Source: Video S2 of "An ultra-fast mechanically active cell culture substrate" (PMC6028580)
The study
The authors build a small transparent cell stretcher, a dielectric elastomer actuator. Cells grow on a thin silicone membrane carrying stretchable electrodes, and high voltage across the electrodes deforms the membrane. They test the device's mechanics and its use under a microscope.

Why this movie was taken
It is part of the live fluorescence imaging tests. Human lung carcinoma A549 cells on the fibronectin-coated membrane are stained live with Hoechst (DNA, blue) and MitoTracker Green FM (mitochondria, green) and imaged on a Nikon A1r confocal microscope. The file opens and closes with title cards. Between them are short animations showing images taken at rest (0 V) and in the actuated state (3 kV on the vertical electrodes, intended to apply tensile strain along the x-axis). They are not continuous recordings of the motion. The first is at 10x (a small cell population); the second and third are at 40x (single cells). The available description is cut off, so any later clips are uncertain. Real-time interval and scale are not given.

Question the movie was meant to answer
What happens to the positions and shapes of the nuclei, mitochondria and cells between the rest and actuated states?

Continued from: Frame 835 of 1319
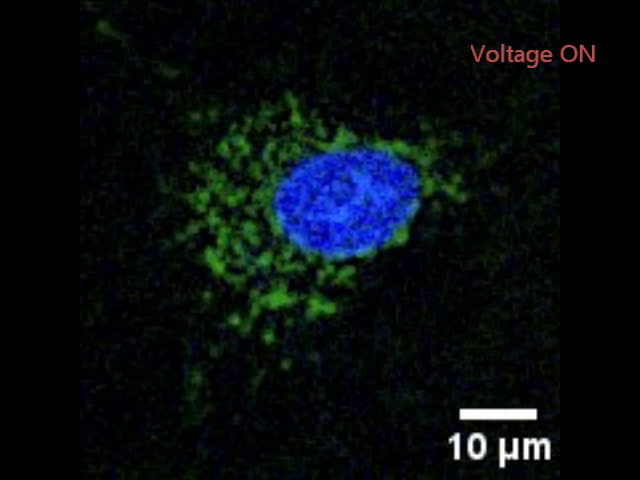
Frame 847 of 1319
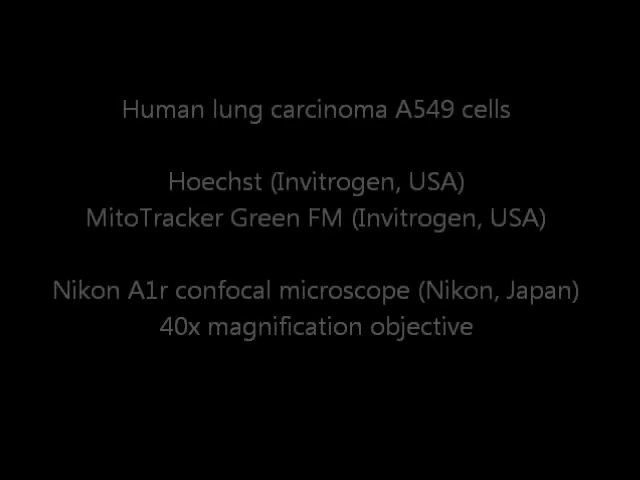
The first A549 cell leaves view still stretched at 3 kV, with its nucleus and mitochondria unchanged up to the cut. A caption then fades in announcing another 40x clip with the same two dyes, so the cells show nothing new here.

The first clip suggests that the cytoplasm around the nucleus lengthens by about 5% while the nucleus gains only 2 to 3%. This agrees with the 10x population, where nuclei hardly lengthened on average, but the cytoplasmic comparison rests on one cell and one pair of stills. The coming clip can test whether it holds more widely. If mitochondria again separate top to bottom, a rotated field would become likelier than a local peculiarity of the first cell.

Nuclear orientation matters too: the first nucleus was loaded across its short axis, where 5% is only about 0.7 µm. A nucleus lying along the stretch should show the same strain as a larger, more easily measured change in length.

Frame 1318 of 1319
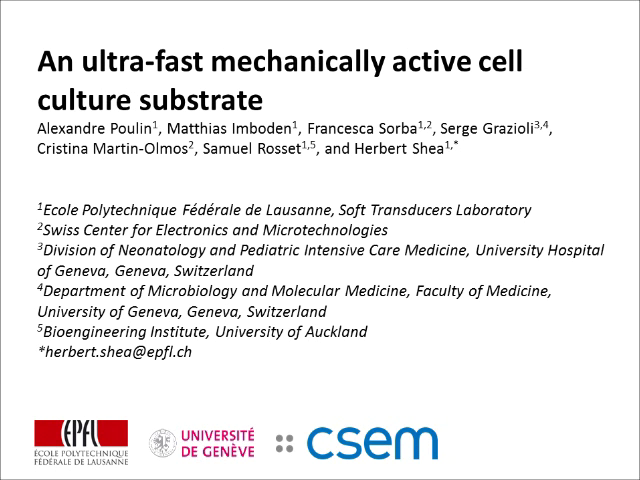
A second group of A549 cells is stretched from left to right, as in the 10x population. A dense mitochondrial network surrounds two touching nuclei, each about 20 µm across, probably one binucleate cell, though its edges are unlabelled. At 3 kV its mitochondria spread by about 7 to 8% horizontally, with some shear and less than 1% change top to bottom. The top-to-bottom strain of the first 40x cell was therefore not shared by all 40x fields; its mounting, the actuation axis or local strain may have differed.

The nuclei ride along: their centres separate by about 1.3 µm horizontally, close to what the surrounding strain predicts. Their outlines widen by only 0 to 3%, and a smaller nucleus beside them changes no more. In stretched MDCK monolayers, nuclear strain averages about half that of the cell [PMC12308074], so partial shielding by a stiff lamina fits. The chromatin pattern inside the pair may lengthen more, by perhaps 5%, so true nuclear strain is uncertain.

A nucleus cut by the field's left edge is carried out of view at 3 kV, then reappears at rest. Two stills alternate before the closing card, so speed, recovery and signalling remain untested.

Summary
A549 cells grip the fibronectin-coated silicone, probably through integrin adhesions, so membrane strain can pass through the cytoskeleton to mitochondria and nucleus. After title cards, the 10x clip shows a sparse population at rest (frame 253). At 3 kV (frame 331), Hoechst-labelled nuclei spread by about 11% along x, with less than 1% change across it, while their own length changes by no more than about 2% on average; they then reappear in their resting places (frame 376). In the first 40x clip (rest, frame 601; 3 kV, from frame 631), one cell's mitochondria shift coherently and the perinuclear cytoplasm lengthens by about 5% top to bottom; the nucleus is carried about 1.6 µm and gains 2 to 3% in height. In the second 40x clip (frames 961 to 1198), mitochondria around two touching nuclei spread by 7 to 8% from left to right, while the nuclear outlines widen by 0 to 3%. All later switches replay the same stills. With no real-time interval, neither response speed, elastic recovery nor active signalling can be judged.

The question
For positions the answer is clear: frames 253, 331 and 376 show nearly uniform, almost uniaxial spreading of nuclei, as expected of attached cells carried by the membrane. For organelles, frames 601 and 631, and 970 and 1000, show mitochondria separating by about 5% and 7 to 8%, with nuclei riding along and changing shape less. The second clip lengthens horizontally like the 10x field, whereas the first lengthens top to bottom, for an unstated reason. Cell outlines are unlabelled, so whole-cell shape is inferred from mitochondria. Chromatin patterns partly match between states, so the optical sections overlap, but nuclear strain stays provisional.

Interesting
1. Nuclear outlines lengthen less than their surroundings in all three clips (frames 331, 631, 1000). Lamin-based stiffness or weak cytoskeletal coupling could shield them; in stretched MDCK monolayers nuclear strain is about half that of the cell [PMC12308074]. Confidence is moderate: the 10x average is consistent, but focus may differ, and the chromatin pattern in the second 40x clip may lengthen by about 5%. Z-stacks of many nuclei at both voltages, with lamin A/C knockdown or LINC disruption, would test this.

2. Cytoplasm lengthens by about 5% in one 40x clip and 7 to 8% in the other, against 11% between nuclei at 10x. Strain may be lost between adhesions and thicker cytoplasm, but the clips may differ in membrane strain or orientation. Confidence is low. Beads in the membrane, imaged with labelled adhesions and actin in the same cell, would separate these explanations.

3. Mitochondria look more punctate at 3 kV in the first 40x clip (frames 631, 751). Stretch-induced fission is possible, but a different optical section or brightness is likelier, because the one gap I followed opens across the lengthening direction. Confidence in fission is very low. Timed z-stacks, with and without Drp1 inhibition, would test it.

